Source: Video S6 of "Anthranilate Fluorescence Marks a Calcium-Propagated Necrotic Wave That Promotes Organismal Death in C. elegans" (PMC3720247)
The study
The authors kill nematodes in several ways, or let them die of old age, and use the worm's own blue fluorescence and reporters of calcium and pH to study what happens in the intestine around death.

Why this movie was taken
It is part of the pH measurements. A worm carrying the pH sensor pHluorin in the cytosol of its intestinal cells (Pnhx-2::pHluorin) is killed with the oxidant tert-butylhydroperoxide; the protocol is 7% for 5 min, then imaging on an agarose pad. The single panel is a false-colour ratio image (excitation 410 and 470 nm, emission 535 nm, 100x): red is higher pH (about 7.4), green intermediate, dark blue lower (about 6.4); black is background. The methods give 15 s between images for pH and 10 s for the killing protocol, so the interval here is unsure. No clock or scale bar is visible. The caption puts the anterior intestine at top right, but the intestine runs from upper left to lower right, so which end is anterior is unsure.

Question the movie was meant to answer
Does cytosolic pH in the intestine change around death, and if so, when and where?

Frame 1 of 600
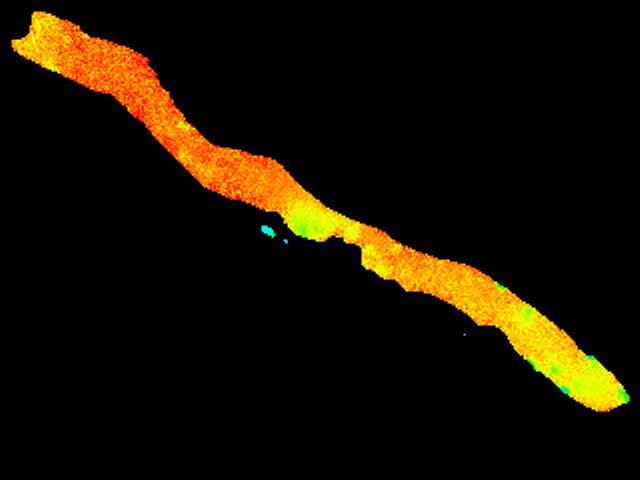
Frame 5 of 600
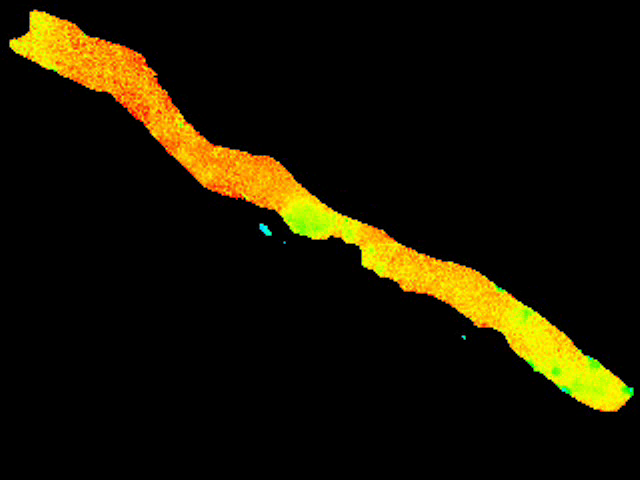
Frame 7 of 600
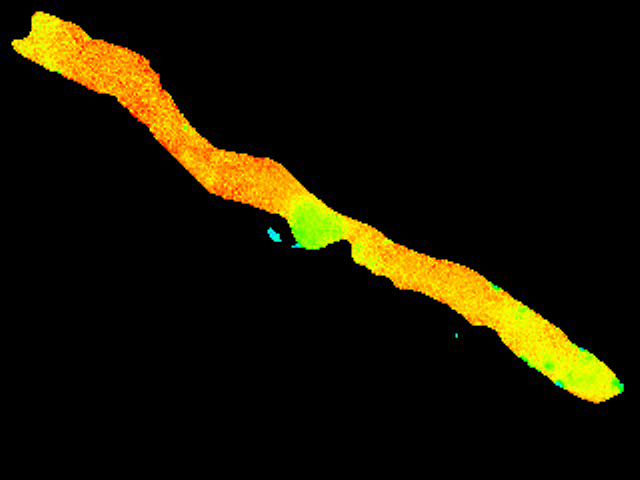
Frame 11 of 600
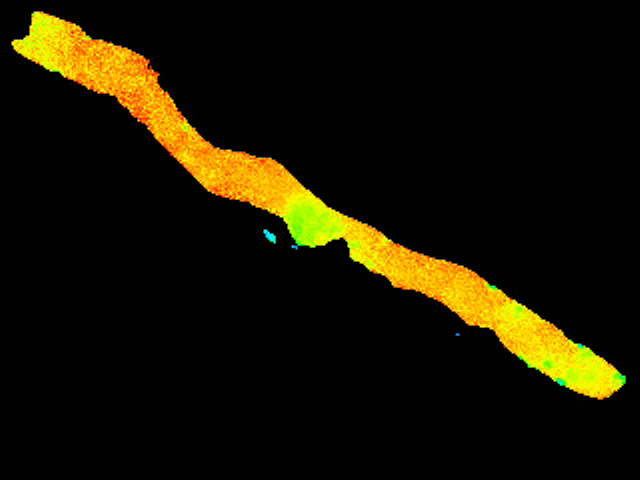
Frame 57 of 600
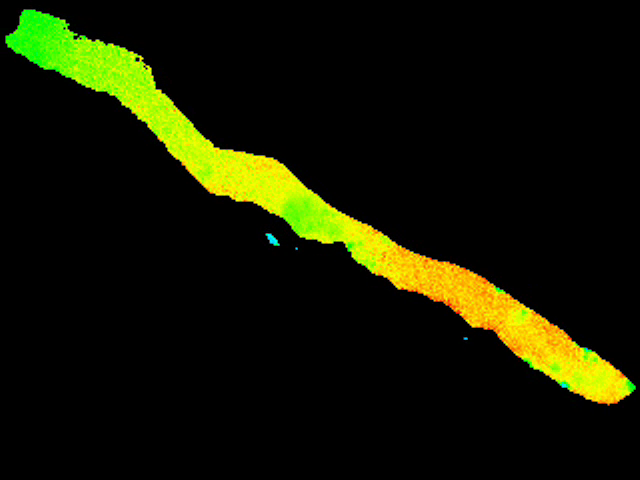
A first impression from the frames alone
The late-failing half becomes more alkaline while the first-failing half is already acidifying. Frames: after the shared dip at frames 5-7, most of the tapered half climbs by frames 18-35 to at or slightly above its frame 1 level. Over the same images the blunt end falls to around mid-range, and the tapered half then slips from about frame 57. Knowledge: bleaching, illumination drift or an organ-wide proton leak should push both halves the same way. Inference: cells ahead of the front may transiently boost Na+/H+ exchange or proton pumping, or a signal ahead of the acid may stimulate export. The background describes no alkaline phase before the fall. Movement and refocusing occur at the start, but the rise continues after the quick movements end.

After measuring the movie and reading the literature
Back gut briefly less acid before death acidification
In one dying worm the later-failing half of the gut became very slightly more alkaline for a few minutes while the other end was already turning acid; the change is real in the movie, but the paper's own supplementary graph shows the same kind of rise without comment, and its averaged graph does not.

This rests on one worm, with no control for cause. A worm poisoned with peroxide dies along its gut from one end to the other, and the gut cells turn acid in that order. The paper calls the first end anterior; in this movie it is the blunt end, so tapered means posterior by inference.

The first reader saw the tapered half grow slightly more alkaline before its turn came. That holds. The file has 300 real images, each shown about twice. Between frames 1 and 3 the ratio drops almost everywhere, including in a speck of debris beside the gut, so this dip is probably instrumental. Afterwards 10 of 20 bins along the gut climb until about frames 24-36 while the blunt end falls; only 7 of 20 exceed their own frame 1 level. The climb is 10-13 degrees of hue, some 20 times the image-to-image noise, yet only about 0.05 pH from the dip and 0.03 above frame 1. It is gone by frames 56-64. Edge and core of the tapered half change alike, gut length is unrelated, and the debris does not rise. A local sensor effect cannot be excluded without the raw 410 and 470 nm images.

The cause is untested. The rise begins with the first images and reaches half its height at frames 12-18 throughout the tapered half, with no band moving ahead of the acid front. That fits living cells recovering from the bath, handling or a last proton cycle better than a signal-driven response (inference). Healthy worms with this reporter show acid pulses tied to defecation, though those are faster. Calcium in Video S5, another worm, shows no opposite posterior change. Active proton export remains possible.

The paper already plots the pattern. In Figure S13C posterior pH rises from about 7.40 to 7.45 over 200-250 s and returns by about 450 s, while the anterior falls at once. At 15 s per image the movie's peak and return fall at those times, though absolute values differ and the fit slightly favours 10-12 s. The text says only that acidosis starts in the anterior. Against generality, the averaged Figure 6E shows no posterior rise, and the Figure 7B model has no alkaline phase. Eight searches found no paper on it.

So this is a small, real feature, plotted but unremarked in the source, most likely with an ordinary explanation. Recording before peroxide, with a pH-insensitive reference and more worms, would settle it.

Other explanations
(1) Optical or sensor cause: refocusing, tissue settling, unequal bleaching, peroxide acting on the sensor. For: an instrumental-looking step at frames 1-3 and a tiny amplitude. Against: opposite directions in the two halves for 20+ frames; edge and core of the tapered half rise alike; no link with length; debris does not rise. Local sensor effects not excluded. About 27%. (2) Active response ahead of the front (Na+/H+ exchange, V-ATPase, calcium or another signal), the first reader's idea. For: simultaneous with blunt-end acidification and slightly beyond frame 1. Against: near-synchronous across the tapered half from the first images, no travelling band; absent from the averaged Figure 6E; no inhibitor, mutant or simultaneous calcium test. About 13%. (3) Autofluorescence from gut granules (death fluorescence) raising the 410 nm channel. For: would mimic a pH rise. Against: it should come first at the anterior end (Figure 7A, a check: spread by 15-20 min), which here only falls. About 6%. Remainder unassigned.

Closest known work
Nearest: PMC3720247 (the source, opened): Figure S13C plots the transient posterior rise, uncommented. Left as new: only that in this movie the rise spans the tapered half (10 of 20 bins), is near-synchronous there, and is slight. PMC9374441 (opened, passages): same Pnhx-2::pHluorin reporter; cytosolic pH falls with each defecation cycle in healthy worms; fast cycles, not death. PMC6952083 (opened, passages): defecation-linked proton movement through PBO-4 and PBO-1; luminal dye, no death. PMC5863043 (opened, passages): muscle contraction and intestinal necrosis waves after the same peroxide; no pH trace or alkaline phase in the passages returned. PMC3735983 (opened, passages): review; acidosis only. PMC3288054 (abstract only, in search): alkalinisation raises cytosolic calcium in cells; an untested lead. Searches in checks found no paper on posterior alkalinisation at worm death.

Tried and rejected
Duplicate frames removed before noise was judged. Colour saturation: not at these hues. Organ-wide drift in frames 6-54: debris does not rise, but it later falls 182 to 222 deg, so part of the long decline may be shared drift or stray light from the worm. Body length: r = 0.00. Edge effect: edge and core agree. Travelling rise ahead of the front: not seen. Fit to S13C at 8-20 s per image: pattern and timing agree at 15 s, but absolute values do not, and the lowest RMS values were at 10-12 s, so neither the interval nor the worm's identity is settled. Opposite calcium change in S5: not seen. One script failed on a missing library.

